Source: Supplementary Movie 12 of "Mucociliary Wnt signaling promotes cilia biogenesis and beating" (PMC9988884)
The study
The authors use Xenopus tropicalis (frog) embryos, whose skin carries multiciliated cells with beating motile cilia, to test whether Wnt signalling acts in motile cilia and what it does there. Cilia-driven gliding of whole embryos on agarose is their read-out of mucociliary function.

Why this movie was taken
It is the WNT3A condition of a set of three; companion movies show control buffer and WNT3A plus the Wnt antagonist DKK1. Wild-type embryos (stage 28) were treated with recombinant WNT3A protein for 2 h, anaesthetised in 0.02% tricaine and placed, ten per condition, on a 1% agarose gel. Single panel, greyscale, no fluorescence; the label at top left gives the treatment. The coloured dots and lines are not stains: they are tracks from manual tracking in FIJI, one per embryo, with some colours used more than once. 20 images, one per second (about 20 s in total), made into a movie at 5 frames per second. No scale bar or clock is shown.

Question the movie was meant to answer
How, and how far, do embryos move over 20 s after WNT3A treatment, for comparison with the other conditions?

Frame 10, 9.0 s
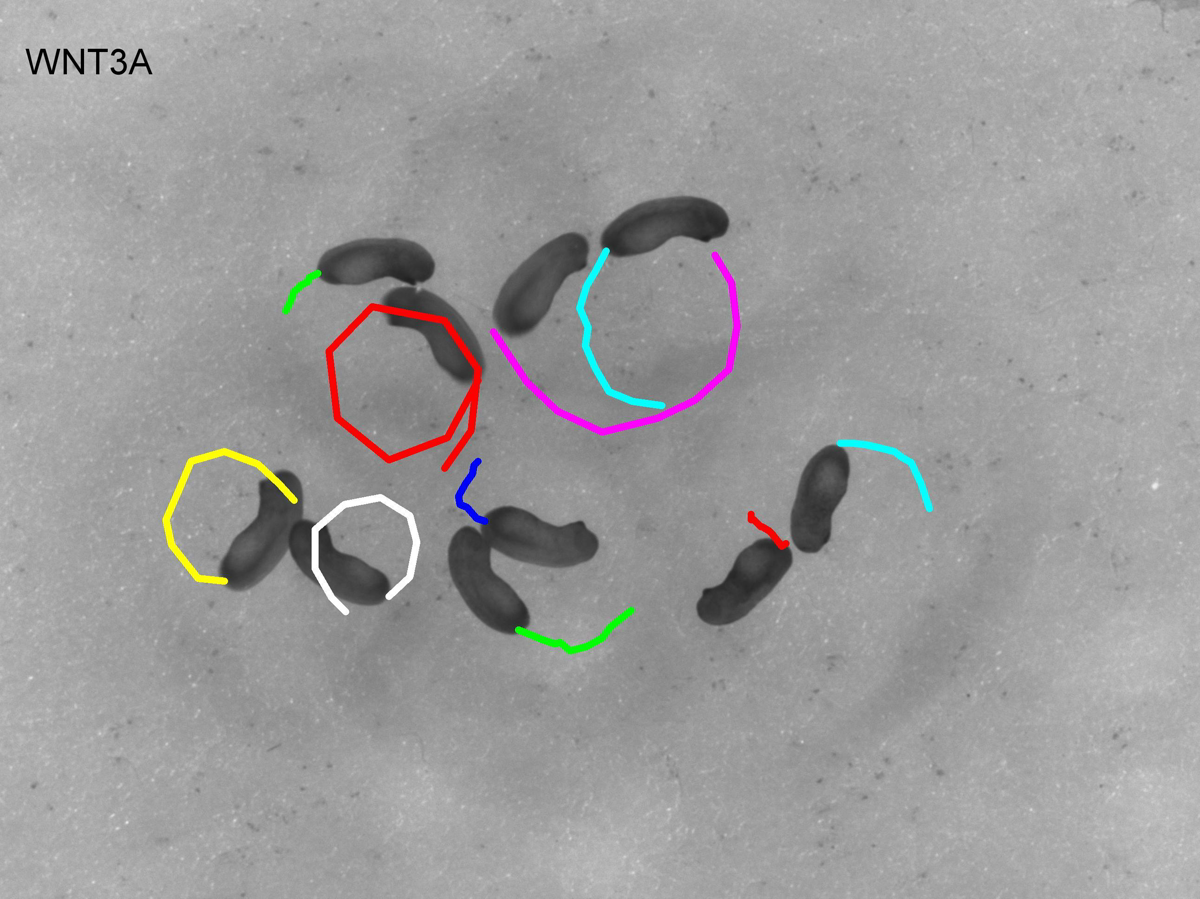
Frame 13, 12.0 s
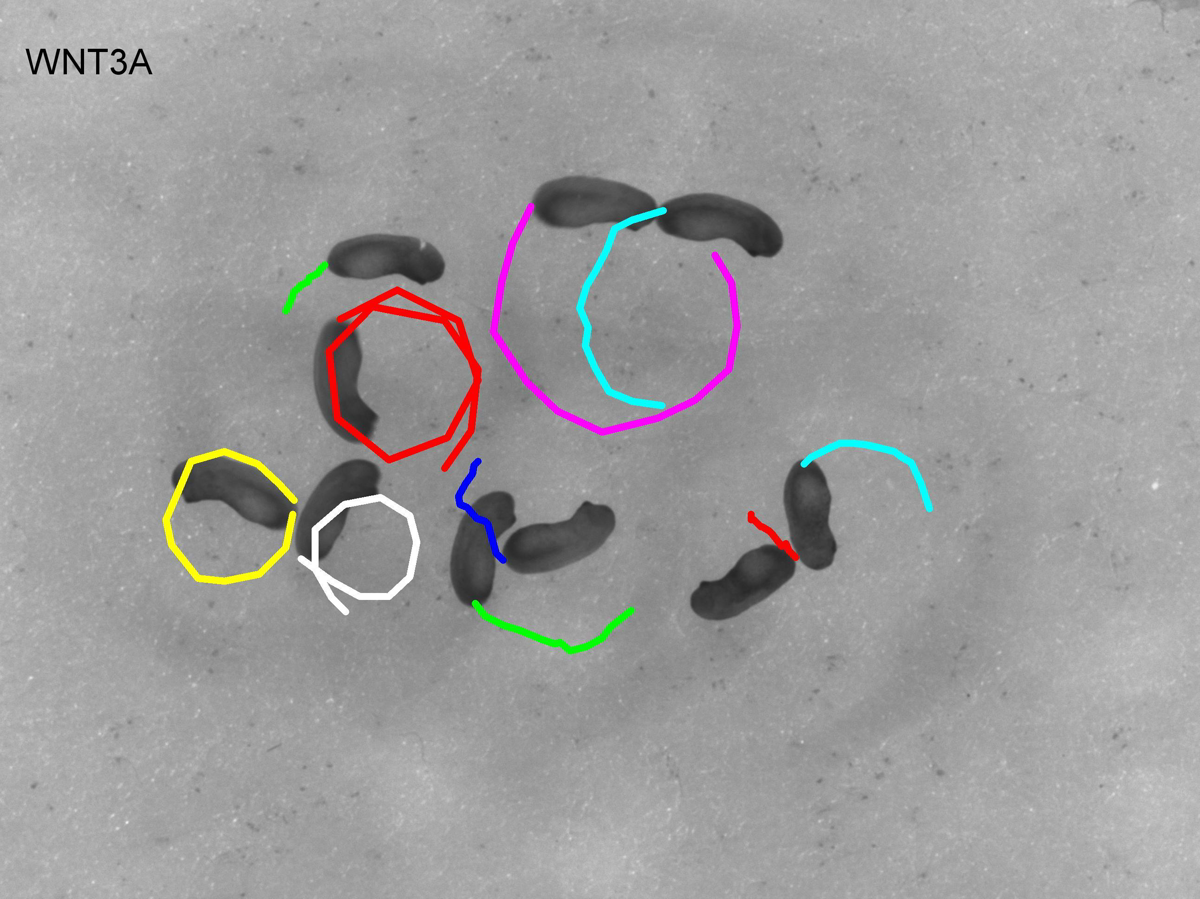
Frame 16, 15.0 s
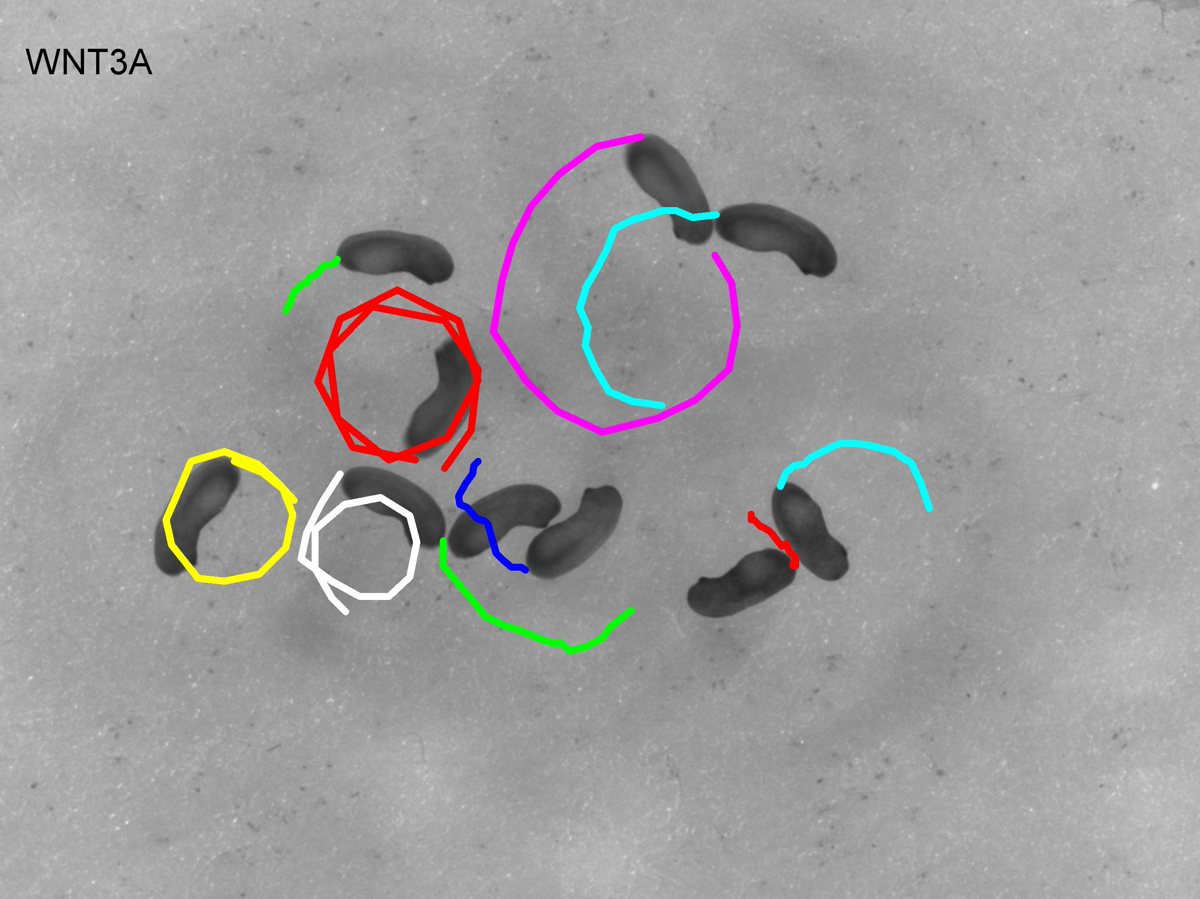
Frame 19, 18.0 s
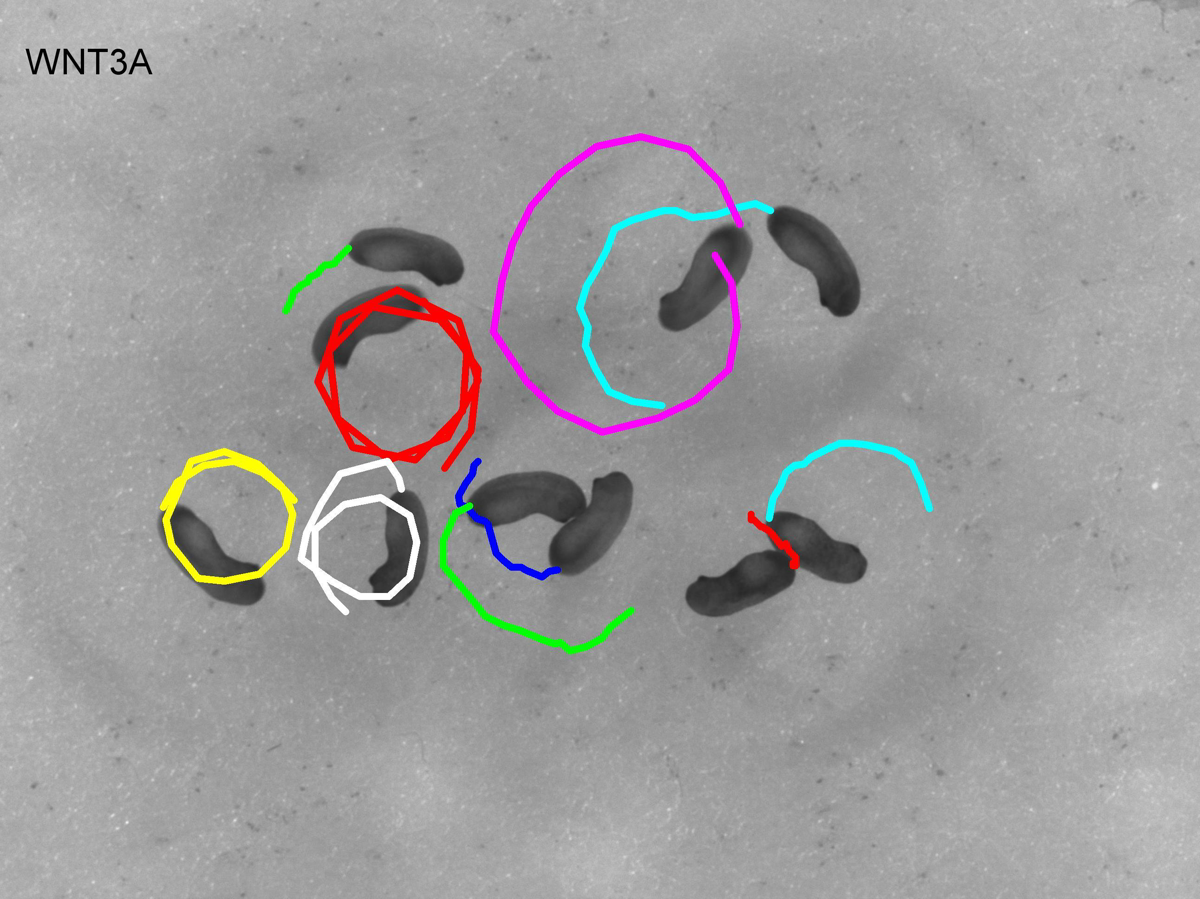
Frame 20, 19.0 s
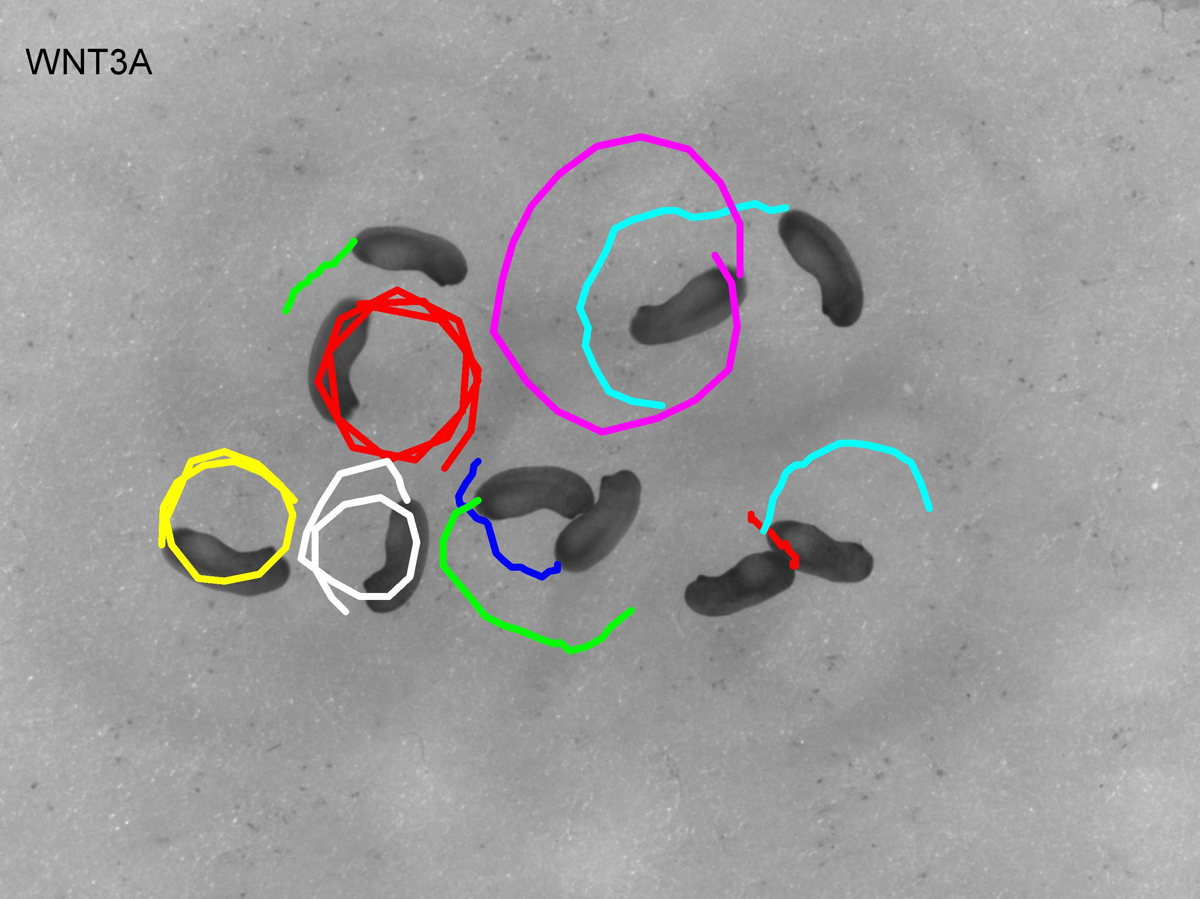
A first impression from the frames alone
A strong glider slows on ground it crossed at full speed one lap earlier. At about 17-19 s this embryo slows to less than half its earlier speed. It lies almost where it lay, in a similar orientation, at about 5 s, when it was gliding freely at full speed. This internal control, not used in the notes, argues against a fixed rough or sticky patch of agarose. What changed between passes is the neighbourhood. Just before slowing, its tail took large steps (about 14-16 s) after running back to back with the fastest embryo and then meeting a lower-pair embryo's tail with its head. That tail still points toward its back across a small visible gap. Candidates are tailward ciliary outflow from that neighbour, an unseen mucus strand, mucus laid down since the first pass, or a real drop in ciliary drive. The overlap in place and the slowing are seen; the cause is inference. The large tail step before slowing is partly rotation.

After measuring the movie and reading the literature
A gliding frog embryo slows after a collision
One of ten WNT3A-treated frog embryos lost about two thirds of its speed on ground it had crossed at full speed eleven to thirteen seconds earlier; the cause is untested, and embryos in the paper's other movies also slow suddenly, most of them near a neighbour but a few well away from one.

The cause could not be tested: that needs cilia imaging, tracer beads or a mucus label. What follows on cause is inference from one embryo.

Frog embryos glide because skin cilia push fluid from head to tail; the study compares distance glided in 20 s. The first reader saw one strong, clockwise-circling WNT3A embryo slow near the end of the film on ground it had crossed at full speed a lap earlier.

The slowing is real, in 1 of 10 embryos. Fitting the whole body in every frame, I found steps of 19-26 px/s up to frame 17, then 15, 10 and 8; turning fell from 39 to 20, 8 and 8 degrees/s. Other fast embryos held their speed, so timing is not to blame. The ground is shared: outlines at frames 20 and 7 overlap by 0.63, and the body looks the same. A fixed rough patch is a poor explanation.

Before slowing it touched or nearly touched embryo 5 (frames 9-13), embryo 4 (13-15) and embryo 10 (16). Those contacts changed its turning but hardly its speed. It slowed while moving away, the gap growing from 15 to 43 px, with no sideways push. In the first pass another neighbour's tail was about as near, without effect. Outflow is therefore unlikely, though untested. No strand is visible and none can have been taut between the two tails, but clear mucus attached elsewhere would fit the straightened path.

The companion films cut both ways. Speed halves in 12 of 50 embryos, and 4 of those 12 had gaps above 30 px throughout: one, over 100 px from any other, went from 11 to 1 px/s near the image edge; another stopped at about 50 px. A neighbour is thus not necessary. But the other 8 did have a close neighbour, and I did not compute how often that happens by chance. In this movie embryo 3 also slowed mildly after contact, while embryos 2, 4 and 5 did not. The isolated cases differ in treatment or stage, are not second laps, and could themselves be snags.

Fig. 4d plots this very track, neighbours removed, and Fig. 4e averages it into one speed; the passages I read do not mention the slow-down. The supplement's pages were not viewed. Limited searches found no report elsewhere. Variable drive or grip (0.43) is slightly ahead of drag after contact (0.33). The modest lesson: a 20-s mean hides within-track stalls.

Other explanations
1. Snag, drag or mucus strand picked up at contact (about 0.33). FOR: slowing follows three contacts; sideways motion goes to zero and the path straightens, as a pull from behind would give; embryo 3 of this movie also slows (17 to 11 px/s) on leaving embryo 2; 8 of 12 slow-downs elsewhere had a close neighbour; DKK1 embryo 1 drops from 22 to 2 px/s and then pivots about its tail without visible contact. AGAINST: embryos 2, 4 and 5 of this movie left contacts at unchanged speed; no strand visible (clear mucus would not show); the tail-to-tail distance to embryo 10 still shrinks (100, 77, 68, 67 px), so no taut strand joins those tails. A strand from elsewhere on the body or to the gel is not excluded.
2. Mucus or changed gel surface laid since the first pass (about 0.13). FOR: embryo 10's tail track came near. AGAINST: embryos 4 (895 degrees of turning) and 5 (529 degrees) re-run nearly the same circles without slowing.
3. Tailward outflow from neighbour 10 (about 0.08). AGAINST: no sideways push; speed falls as the gap grows from 15 to 43 px and was 23 px/s as it opened from 4 to 15 px. In the first pass embryo 6's tail tip was about 41-42 px from the body (nearest body gap 20-22 px) at frames 4-5 with no slowing, against 24-50 px for embryo 10's tail tip while slowing. FOR: embryo 6 is a slower glider, so its outflow may be weaker, and the geometry differs; no tracer was used.
4. Fixed rough patch, timing or tracking error (about 0.03): contradicted by the first pass and by other embryos' steady speeds.

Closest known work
PMC9988884 (opened): nearest; same assay, same track, reports variability between embryos and batches. Left as new: only a timed within-track slow-down on re-crossed ground, in one embryo. PMC7616087 (passages opened): stage 28 Xenopus laevis in tricaine, flow driven by multiciliated cells and their interactions on one embryo; no gliding or embryo-to-embryo interaction in the passages read. PMC5823443 (passages opened): Xenopus embryos secrete mucus in amounts that can be altered; no gliding result in the passages read. PMC12019409 and PMC5364628: search openings only. Six searches found no report of contact-linked or within-track slowing; limited to openly licensed titles and abstracts.

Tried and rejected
Uneven frame timing (other fast embryos steady); image shift; body roll or shape change (a small roll is not excluded); neighbour outflow; tail-to-tail strand; visible strand (none, insensitive to clear mucus). The slow-down detector finds stalls plain to the eye but misses the gradual Co embryo 4. Not run: chance rate of a neighbour within 15 px for non-slowing windows, so the 8 of 12 cannot be called an excess.

